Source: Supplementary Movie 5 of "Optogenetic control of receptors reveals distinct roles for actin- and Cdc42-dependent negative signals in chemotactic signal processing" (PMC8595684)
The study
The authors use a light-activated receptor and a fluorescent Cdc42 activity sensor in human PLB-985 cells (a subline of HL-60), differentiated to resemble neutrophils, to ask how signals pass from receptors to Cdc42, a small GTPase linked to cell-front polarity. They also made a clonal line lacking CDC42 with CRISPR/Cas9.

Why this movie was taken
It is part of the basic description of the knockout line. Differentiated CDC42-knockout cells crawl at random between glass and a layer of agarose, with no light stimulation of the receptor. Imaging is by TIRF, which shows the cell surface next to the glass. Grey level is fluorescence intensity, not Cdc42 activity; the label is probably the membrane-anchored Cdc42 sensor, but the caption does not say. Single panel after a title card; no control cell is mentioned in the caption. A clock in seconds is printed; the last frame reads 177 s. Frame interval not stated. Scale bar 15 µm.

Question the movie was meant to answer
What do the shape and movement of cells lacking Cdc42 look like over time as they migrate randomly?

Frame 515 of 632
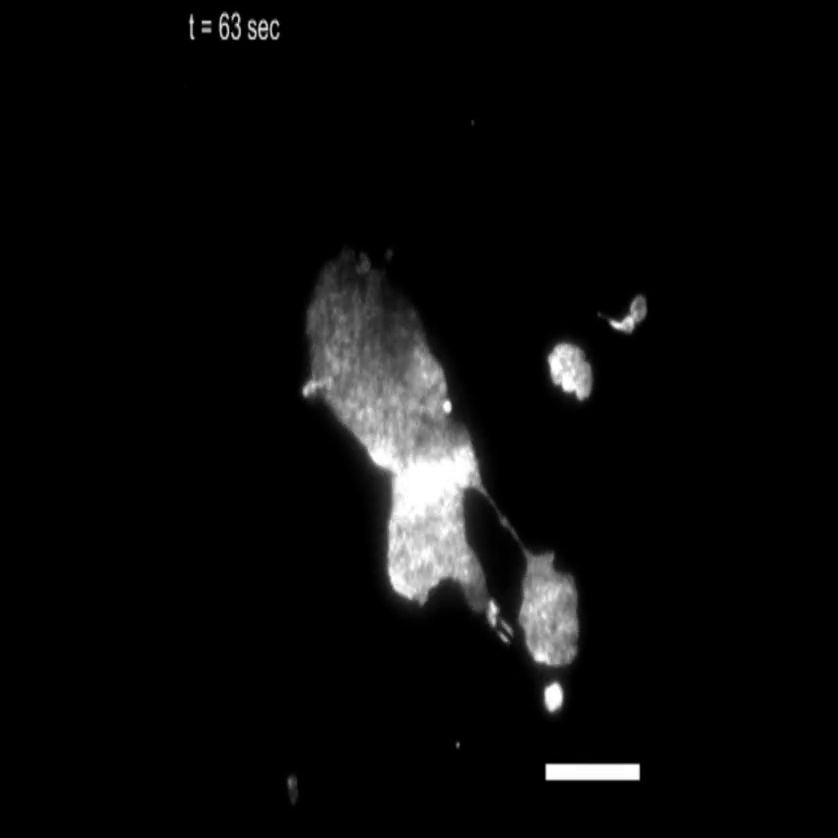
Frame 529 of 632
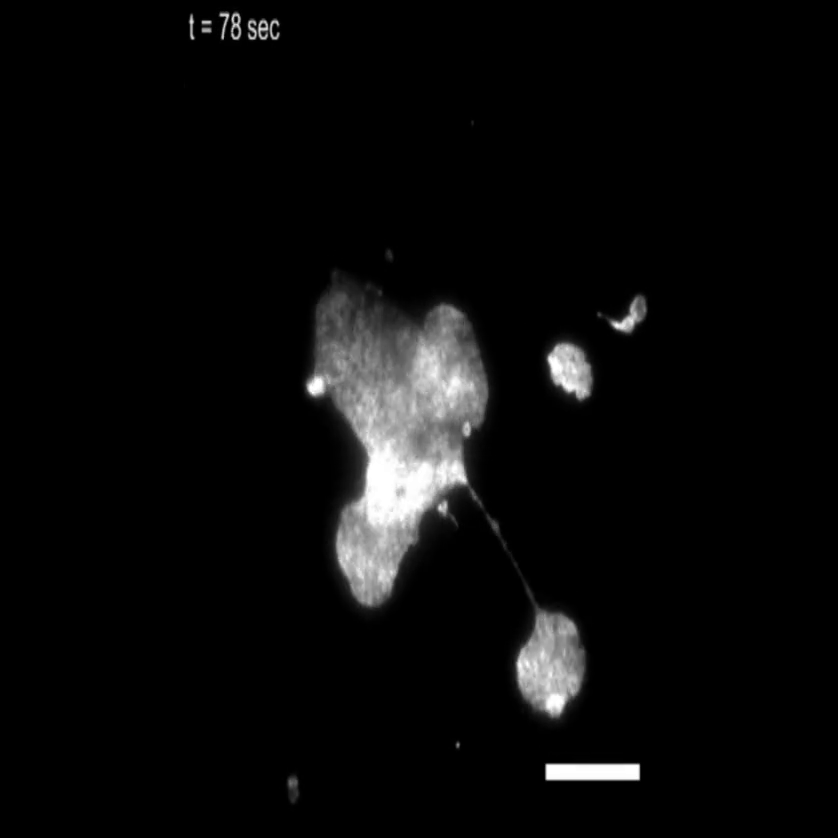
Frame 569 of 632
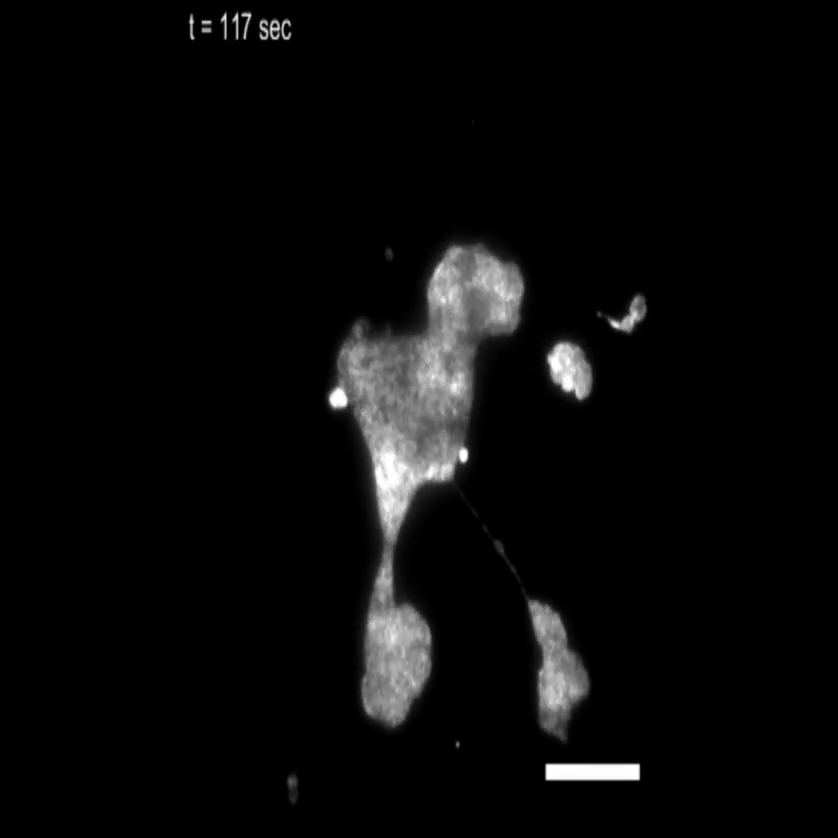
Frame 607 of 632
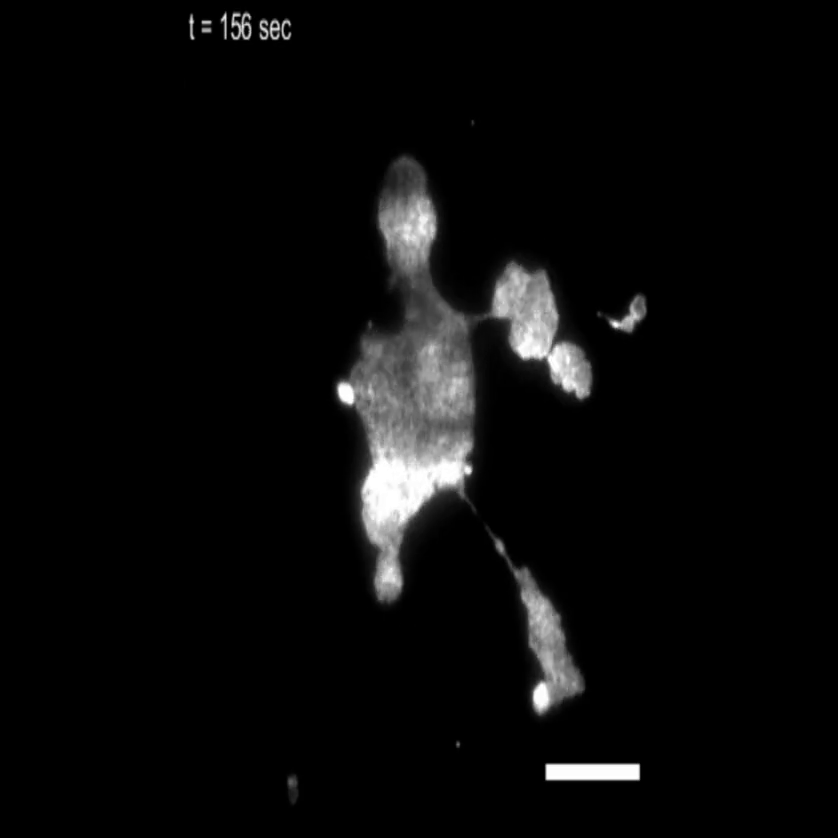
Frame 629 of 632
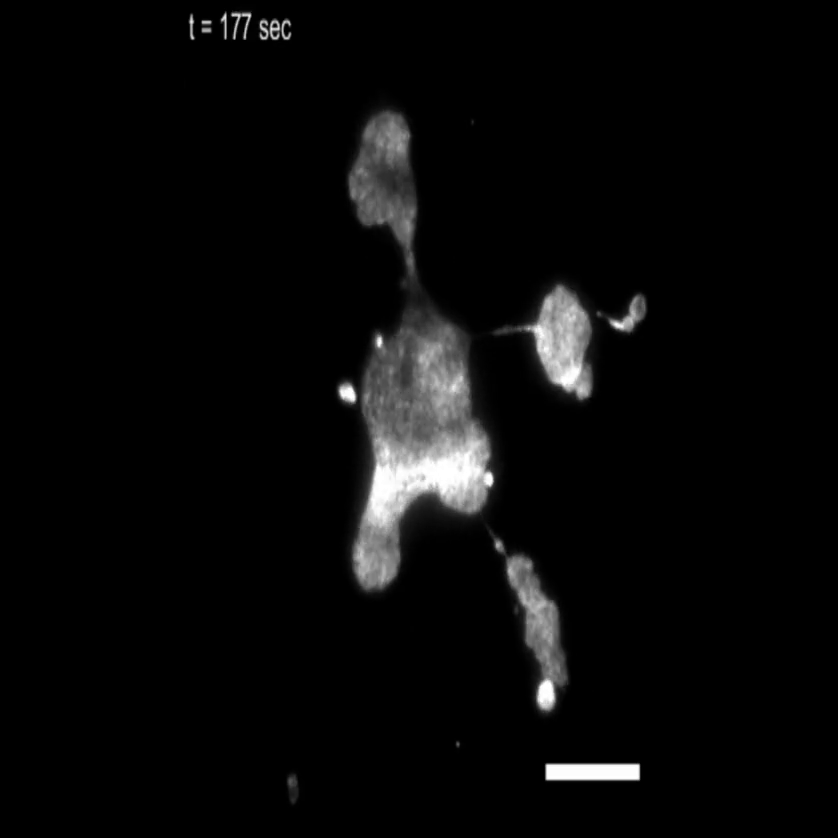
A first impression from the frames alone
The tether is pinned to the glass part-way along, which may mechanically isolate the two bodies it joins. Seen: a small bead on the strand keeps almost the same position relative to static debris from about 87 to 177 s, while the strand lengthens, dims, bows and shortens and both end bodies change shape. A bead that floated on a freely stretched strand should shift with the strain, and a flowing bead should drift to one end. Inference: the bead is a substrate attachment. Pull from the departing body would then end at the bead and not reach the central mass. This would explain why the front crawls without dragging the body, why most lengthening is on the far side of the bead, and why linked parts behave as independent fronts. The notes call the bead nearly stationary but do not follow it through relaxation or draw this consequence.

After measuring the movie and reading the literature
A tether bead moves, then stays put
On the one beaded strand we could follow, in a crawling cell lacking Cdc42, the bead was carried about 4.5 µm while the strand stretched and then stayed still while the strand shortened, so it was not a fixed anchor during the pull.

Movie 5 shows Cdc42-knockout cells whose fronts pull away on thin strands. The first reader proposed that a bead on one strand of the second cell is an attachment to the glass, ending the pull from the far body there. What follows rests on that one strand; contact, cutting and force could not be tested.

The stillness is real but late. From 102 to 177 s the bead stays within about 0.2 µm (SD) while the strand shortens from 25.7 to 7.3 µm, and debris excludes stage drift. Earlier it is not still. From 51 to 102 s, when the strand lengthens, it is carried 4.5 µm. Uniform stretch predicts this better than a fixed point, though not closely (1.56 against 2.90 µm), and the two segments lengthen by similar factors. That meets the reader's own refuting condition for the pull. The far body was already moving away then, so a fixed anchor at the bead cannot explain how it left.

Later, the far segment is not shrinking towards a pin. Its pattern of swellings and gaps stays put in glass coordinates in 16 of 16 images from 84 to 129 s, four of which form the reference, while its end advances over it. From 111 to 129 s the match expected from uniform shrinkage is negative in all seven images. This supports a body extending back over a strand that stays in place. Against a simple version, the pattern moves 0.5-0.8 µm away from the bead at 132-138 s and is unreadable afterwards; a fixed TIRF height pattern is not excluded.

Sideways movement favours some retention. During the pull the far part sweeps 1.2-2.3 µm, so the measurement can see motion. From 102 to 144 s the root end swings 1.3 µm, the bead about 0.25 µm, and the strand beyond almost nothing, where a free straight strand would shift about 1 µm. The bead is thus the near edge of a still stretch. A late anchor at that edge remains possible: late hinge fits fall close to it. So does friction in the narrow gap without adhesion.

Cell 1's tether has no static point; its middle ranges over 4.7 µm. Movie 4 has no comparable strand, so there is no repeat.

The source paper counts tethers, but the passages, Fig. 4 and Supplementary Fig. 3 contain no analysis of beads or attachment. A stationary swelling as the adhesion point of a swaying strand is already published for migrasomes, with integrin staining. I rate this a modest, single-strand case of a known kind; isolation is contradicted during the pull and untested afterwards.

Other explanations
1. Point anchor at the bead that isolates the two bodies, about 20%, and only if formed after about 99 s. For: bead static; near part pivots there; in the late windows (114-153 s) a hinge fits slightly better than a parabola, at y 540-544 against bead 546, though the bead sits off the strand line and bends the trace. Against: carried 4.5 µm during the pull with both segments lengthening alike; strand beyond it equally still; no uniform shrinkage towards it; early bow (81-99 s) is distributed, best hinge y 568-570, bead 536-541.
2. Low tension plus drag in the narrow gap, no adhesion, about 20%. For: the far body re-covers the strand, so little strain reaches the bead. Against: a root swing above 1 µm leaves the far part still for 42 s. Not separable without force or contact data.
3. Freely stretched strand throughout, about 3%: roughly fits the pull, rejected after 102 s (2.5 µm error).
4. Drift, repeats or tracking noise, about 2%: checks.

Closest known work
PMC5674152 (opened), nearest: migrasomes, swellings on retraction fibres, are largely stationary while fibres sway; integrin lies on their underside; they are read as the point of adhesion tethering the fibre. Same: still swelling, swaying strand, anchor reading. Left as new: a strand joining two active fronts of one neutrophil-like cell, a bead carried first and still later, and a still stretch beyond the bead that the far body re-covers; all in 1 strand, with no adhesion marker.
PMC9950420 (opened in passages): swellings on retraction fibres can arise from membrane stress without an anchor.
PMC8230032 (opened in passages): neutrophil tethers under flow are load-bearing and substrate-anchored.
PMC8595366 (opened by word search): no match for tether. PMC4900667: listing only. PMC3308728: not available.

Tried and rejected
Near-segment texture scaling: control failed, no claim. Fixed-band kymograph: limited by cell bodies, replaced by ridge traces. Integrated strand brightness: depends on root threshold and nearby bright bodies, not used as mass. Root position jumps with the width threshold before 66 s, so early near-segment lengths are approximate; from 66 s, 6.1 to 11.8 and 7.3 to 13.9 µm (both 1.9x). The 87-99 s lateral window was uninformative because the chord hardly moved. Early strand of cell 2 and its lower-left and right-hand strands: looked at, not measured and not counted.

